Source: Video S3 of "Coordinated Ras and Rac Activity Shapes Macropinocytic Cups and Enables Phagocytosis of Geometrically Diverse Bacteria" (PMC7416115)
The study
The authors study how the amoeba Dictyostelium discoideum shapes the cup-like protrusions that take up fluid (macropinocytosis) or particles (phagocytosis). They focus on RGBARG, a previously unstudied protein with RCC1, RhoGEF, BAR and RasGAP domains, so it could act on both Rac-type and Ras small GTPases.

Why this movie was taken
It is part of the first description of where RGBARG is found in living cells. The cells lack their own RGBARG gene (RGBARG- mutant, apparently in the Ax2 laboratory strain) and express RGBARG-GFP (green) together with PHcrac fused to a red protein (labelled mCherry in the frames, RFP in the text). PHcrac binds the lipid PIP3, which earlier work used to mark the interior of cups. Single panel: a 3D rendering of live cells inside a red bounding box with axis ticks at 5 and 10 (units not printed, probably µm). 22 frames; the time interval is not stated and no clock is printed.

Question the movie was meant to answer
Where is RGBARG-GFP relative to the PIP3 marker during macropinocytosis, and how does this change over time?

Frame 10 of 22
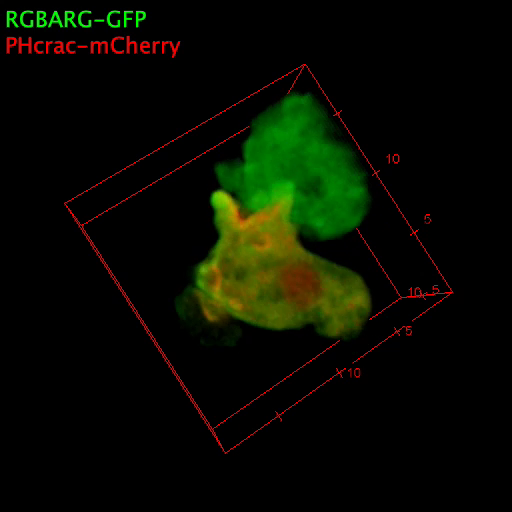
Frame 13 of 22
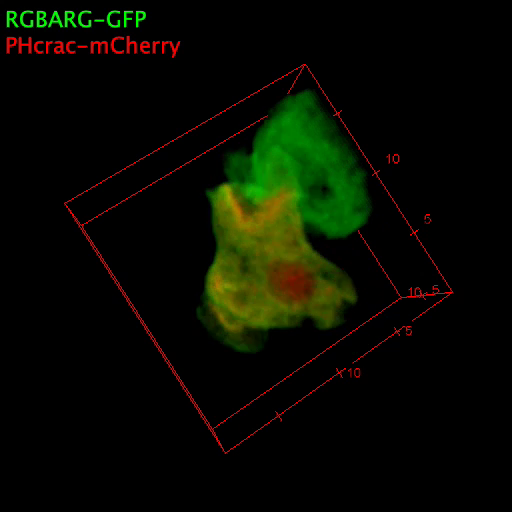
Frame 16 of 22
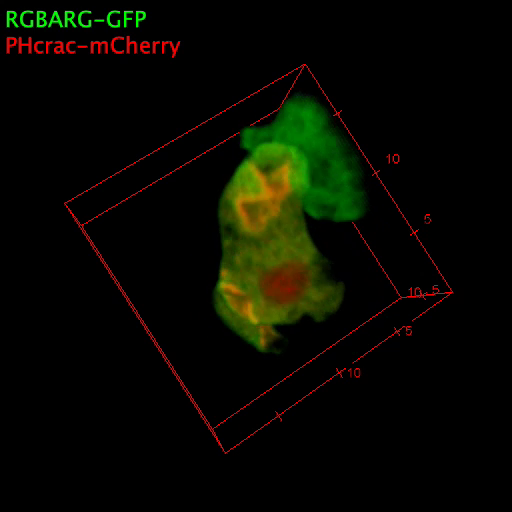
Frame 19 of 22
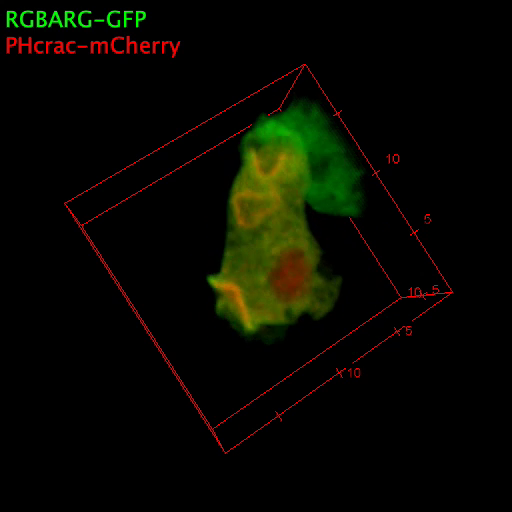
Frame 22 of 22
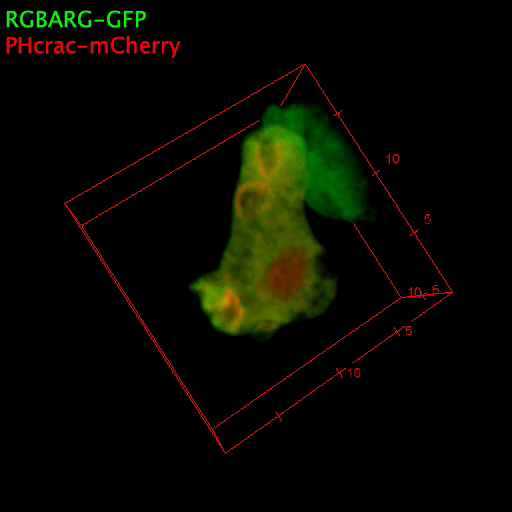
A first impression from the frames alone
An infolding RGBARG-rich lip lobe divides one cup into a closing lower pocket and a still-open upper cup. Seen: a lobe on the free lip, bright in RGBARG-GFP and edged with PHcrac only on its cup-facing side, thickens (14-15) and meets the opposite wall (16). Below it PHcrac traces a nearly complete pocket, and above it a smaller V remains. Cytoplasm then separates the two (17-19). Known: macropinocytic cups can close at the lip or nearer the base, and lobed cups can release several macropinosomes. Inference: RGBARG-rich membrane pushed inward across the cup wall may act as a septum, so the rim programme could cut a PIP3 domain in two as well as enclose it. This goes beyond a simple rim-versus-interior description. A single rendering angle cannot prove that the lobe crosses the cup.

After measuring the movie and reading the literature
Rim-protein flap appears to divide a drinking cup
In two filmed amoebae, one event each, a flap of membrane carrying the cup-rim protein RGBARG appears to swing across an open drinking cup, leaving a pocket below and a still-open cup above; whether the flap spans the whole cup, and what drives it, was not tested.

Amoebae drink by closing a cup of membrane. PIP3 lines the inside and RGBARG marks the rim. Can rim membrane also cut across a cup? The decisive tests (orthogonal slices, an actin or Scar marker, a fluid dye, and a count of flaps with and without RGBARG) could not be run. What follows rests on two events in two cells.

In Video S3 the doubly labelled cell has one V-shaped PIP3 wall up to frame 14. In frame 15 a lobe lies across it, 2.4 times as bright in RGBARG-GFP as cytosol and so like the ordinary rim (2.2 times), with the PHcrac peak on its cup-facing side. The wall then outlines a pocket below and shares a border with a smaller V above (frame 16). From 17 there are two PHcrac walls with cytoplasm between them. The first reader's observation stands, with one correction: the lobe begins as a separate bright piece between the walls in frames 11-14 and then joins the left lip, so it is probably a neighbouring part of the rim.

S3 has a single rendering angle. Video S1 is one optical plane. There a flap lies inside an open cup (frames 4-5), bridges it (6), and leaves an inner pocket while the outer cup stays open (7-9). This was judged by eye in another cell without a PIP3 label.

Some results go against the reading. The S3 pocket is enclosed at the stricter middle threshold only in frame 15, and PHcrac still lines it at the end, so sealing is not shown. In S1 the flap is dimmer than the rim (about 2.5 against 3.3-3.5 times cytosol) and the automatic enclosure test failed. About three of four closures in that cell show no flap. Nothing was seen in the phagocytosis frames viewed.

RGBARG may only mark the flap. Patches split frequently in cells lacking it, so it is not needed for splitting as such.

The source passages read use S3 for peripheral localisation only. The behaviour is largely known: most new cups arise by splitting, including division in the middle (PMC5154761), and cups can pinch at the base while still open, or form lobes (PMC7614961). Simulations close at the waist (PMC8560551). What is left as new is rim-level RGBARG on the dividing flap, where basal closure lacked Scar/WAVE and flaps were rarely, if ever, seen sealing cups. I rate it a new case of a known kind.

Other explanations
1. Overlap in the rendering, the lobe lying in front of or behind the cup: about 14%. For: one viewing angle; the bright piece starts apart from the lip. Against: two PHcrac walls with cytoplasm between them later, and the single-plane S1 sequence.
2. Two adjacent cups, the upper one new beside an ordinary lip closure: about 12%. For: the GFP-rich dome behind the cup rises in frames 11-15 and carries the upper cup. Against: the upper V shares the dividing wall and the right wall of the first V in 15-16. This grades into division of one cup.
3. Basal closure (PMC7614961): about 4% for this event. For: a pocket forms below an open cup; S1 frames 16-19 look like this mode. Against: Scar/WAVE was not detected at basal closure sites, whereas a rim-bright lobe sits here; indirect, since RGBARG is not Scar.
4. Effect of the RGBARG-GFP construct on cup behaviour: not excluded and may coexist with the above. It is extrachromosomal and acts as dominant negative for large beads, though it rescues macropinosome formation. Patches also split in cells without it.

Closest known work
Nearest: PMC5154761 (passages opened): most new macropinocytic cups (62%, n=152) start by splitting, including simple division in the middle and detachment of a small ruffle; SCAR rings follow PIP3 patch edges. Same: one cup becomes two. Differs: F-actin/Rac reporters, no RGBARG.
PMC7614961 (passages opened): lip closure, basal closure leaving PIP3 to yield more macropinosomes, lobed cups releasing several. Same: pocket with a cup still open above. Differs: Scar/WAVE absent at basal closure; at lip closure 'We rarely, if ever, observed flaps of membrane sealing them'.
PMC8560551 (passages opened): simulated closure at the waist with the open half continuing; cup splitting. A model.
PMC7616836 (passages opened): review; cups split and fuse.
PMC8355319 (abstract only): macrophage macropinosomes mostly form by colliding ruffles.
PMC7416115 (source, opened).
Left as new: rim-level RGBARG on a flap at the dividing site, 2 events.

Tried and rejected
Filled-contour detection as proof of sealing: rejected, only frame 15 passes above the lowest threshold. Lobe from the free lip alone: rejected, a separate bright piece is seen in frames 11-14. Enclosed-hole detection in S1: failed its own check, calling the lumen enclosed in frame 5 and missing the pocket in 6-9, so the repeat rests on the images of a check and on flap brightness. Splitting in mmc7 and mmc8: not counted, RGBARG unlabelled. A GFP-rich ridge between two PHcrac patches in S3 frames 3-5: too overlapped to count. No conversion to microns or seconds for S3.

